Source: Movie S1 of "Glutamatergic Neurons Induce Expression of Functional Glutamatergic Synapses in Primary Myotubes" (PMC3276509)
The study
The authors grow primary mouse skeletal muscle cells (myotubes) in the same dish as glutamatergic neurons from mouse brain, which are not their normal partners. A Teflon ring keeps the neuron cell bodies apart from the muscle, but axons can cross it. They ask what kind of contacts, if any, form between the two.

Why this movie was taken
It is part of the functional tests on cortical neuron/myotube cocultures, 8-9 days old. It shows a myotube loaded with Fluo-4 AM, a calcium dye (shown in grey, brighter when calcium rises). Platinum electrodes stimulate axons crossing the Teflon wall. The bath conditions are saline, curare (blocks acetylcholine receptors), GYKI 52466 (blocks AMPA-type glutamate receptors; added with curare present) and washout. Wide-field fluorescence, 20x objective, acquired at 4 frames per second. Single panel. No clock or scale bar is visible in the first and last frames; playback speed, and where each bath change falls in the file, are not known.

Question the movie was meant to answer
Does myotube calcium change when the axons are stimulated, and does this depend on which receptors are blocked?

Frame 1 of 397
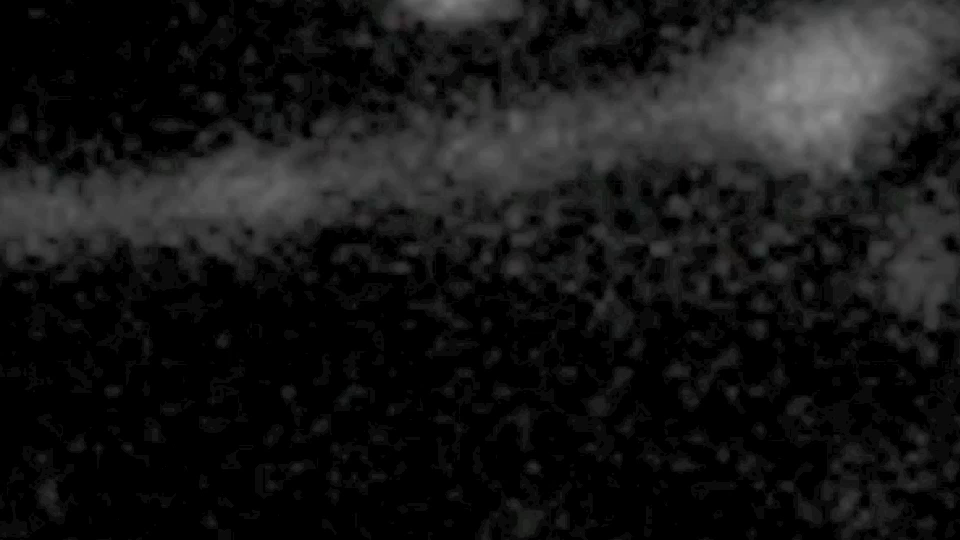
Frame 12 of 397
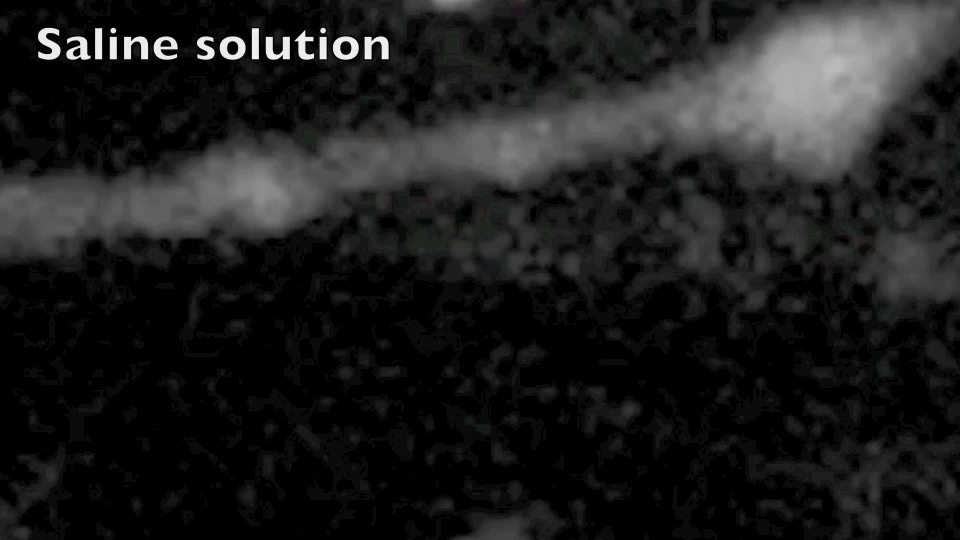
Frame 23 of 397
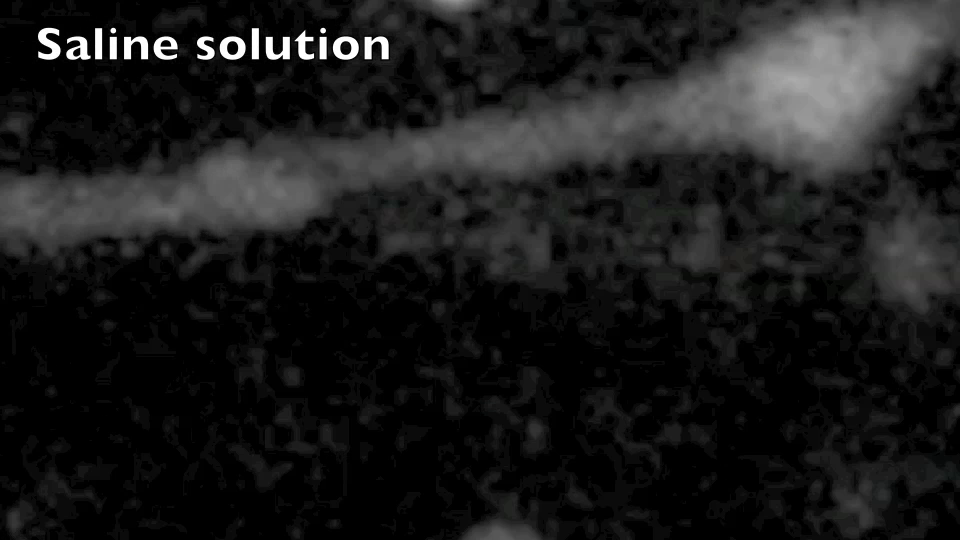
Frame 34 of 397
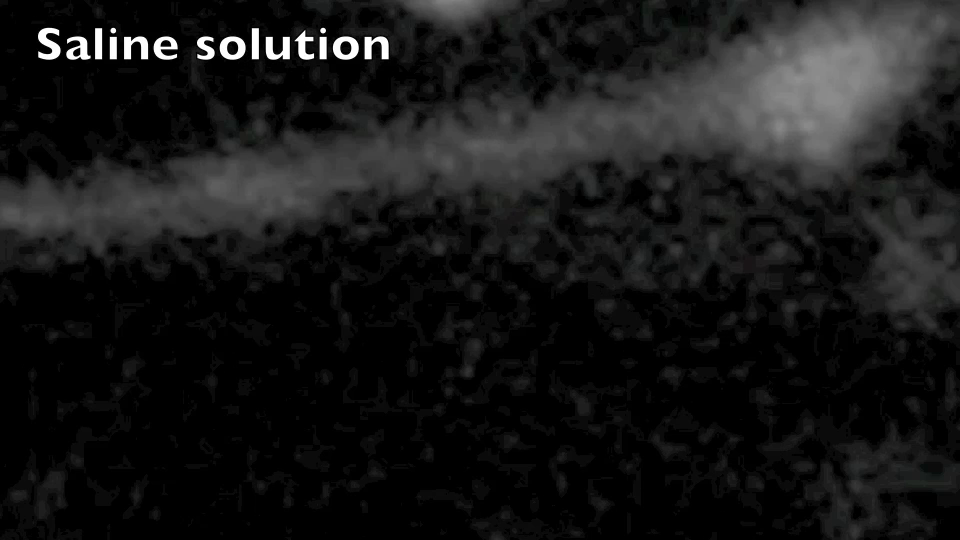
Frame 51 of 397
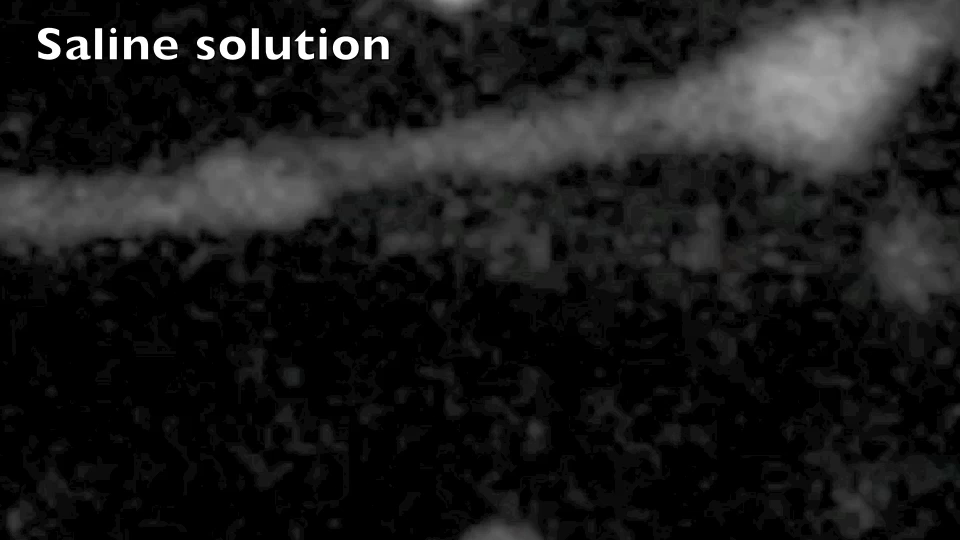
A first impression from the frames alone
One myotube response stands in for three bath conditions. Seen: the transients in saline, curare and the first two in washout share the same rise and peak images, including the random background grain. The kymograph shows near-identical bands, about 29 frames apart in the saline and curare sections. Known: separate recordings would not reproduce camera noise. Inference: ten of the eleven shown transients are one event, so the movie gives no independent evidence that the response survives curare, and the spacing is not a stimulus rate. Editing for illustration is a sufficient explanation; the underlying data may still be sound.

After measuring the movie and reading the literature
Movies reuse one recording for three drug conditions
In both supplementary movies the muscle-cell responses captioned saline, curare and washout are largely the same recording shown again (10 of 11 calcium flashes in the first movie are one image), so the movies themselves do not show that the response survived curare.

No raw recordings are available, so neither the reason for the edit nor the existence of separate data for each bath can be tested here. What follows concerns two movies, each of one field.

The experiment asks whether a muscle cell driven by cortical axons keeps responding when acetylcholine receptors are blocked, and stops when AMPA receptors are blocked. Movie S1 seems to answer with eleven calcium flashes: four saline, four curare, none in antagonist, three washout.

Ten of the eleven are one image. Camera grain in the dark background fingerprints each exposure. Peaks 1-9 share it (r 0.84-0.99). Peak 10 is a differently encoded copy: r 0.59-0.68, zero shift, loading on that image and no other, though half of its grain is unexplained. Peak 11 shares nothing (r at most 0.033), which shows what an independent response of this cell looks like and that the test can recognise it. Unrelated images also sit near zero, so compression is not the cause. The whole file contains only 15 distinct images. Seven of eight cycles jump from 106 to rest and one from 109: splices. The 29-frame spacing is a loop length.

The antagonist section loops four images, and all four reappear in order under Washout between peaks 10 and 11 (r 0.59-0.69). Either washout was padded with antagonist images or the block was built from the pause between responses. Cell outline and focus did not separate the two.

Movie S2, on contraction, does the same with lower certainty. Saline, curare and washout match at consistent offsets in three of three regions (r 0.18-0.35, next best up to 0.15), with identical drift and first four twitches. Individual frames match exactly only 53-62% of the time, within one frame 90-94%. Curare continues beyond the shared stretch. The antagonist section is a distinct, slightly refocused recording.

The text read does not mention looping. Fig. 1B plots three measurements with error bars in curare and washout, and Fig. S2 shows differing images, so the measurements are not one repeated flash and the conclusion may be sound. Fig. S1 has no drug test.

Seen: reuse in S1, and very probably in S2. Untested: cause, intent and the plotted data. The nearest known kind is simple duplication, described for figures in PMC4941872; only this instance is new. It is a presentation artefact, not a biological finding, and I score it low. Unedited, time-stamped recordings would settle it.

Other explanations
1. Stereotyped but separate responses: for, equal stimuli can give equal amplitudes; against, camera grain does not repeat, and peak 11 of the same cell gives r at most 0.033. Under 1%.
2. Codec residue or fixed-pattern noise: for, heavy compression; against, unrelated and adjacent held images near zero. About 1%.
3. Peak 10 a separate event: for, r only 0.59-0.68 and half of its grain variance unexplained; against, null near 0.03, same level, neighbours 346, 351, 357 match the loop at 0.63, 0.66, 0.87, loading 0.71 on that one image. A differently encoded copy fits. Under 3%.
4. S2 similarity from phase-locked twitching or key frames: for, stimulus-period lags give small secondary peaks (up to 0.15) and the three lags are multiples of 12 file frames; against, best lag is the same in three regions and other such lags are much lower. About 4%.
5. Misrepresentation, honest error or illustrative looping: cannot be separated from these files; no probability given.

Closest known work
Nearest opened: PMC4941872 (passages), a survey of image duplication. Same: its category I, identical panels purporting to show different conditions in one paper, which it says is most likely honest error but may be misconduct. Different: it treats figures; my word search found no passage on movies. Left as new: only that these two movies are an instance.
PMC3276509 (opened): source; reports the pharmacology, not the reuse. A search for its correction or retraction returned only the paper itself, which is not exhaustive.
PMC6770210 (opened, no matching passage): review of glutamate at the neuromuscular junction, background. PMC12505991 and PMC7849301 (not opened): duplication screening and image-handling norms.

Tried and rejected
Fixed-pattern noise or codec persistence. Shifted copies (best shift zero). Peak 10 as a blend. Any match for images 358-359 and 380-397 (none above 0.1). S2 antagonist section as a copy of, or loop within, itself or the others (no). Placing the four block images by outline or focus (inconclusive). Fig. 1B inset reuse (saturated).

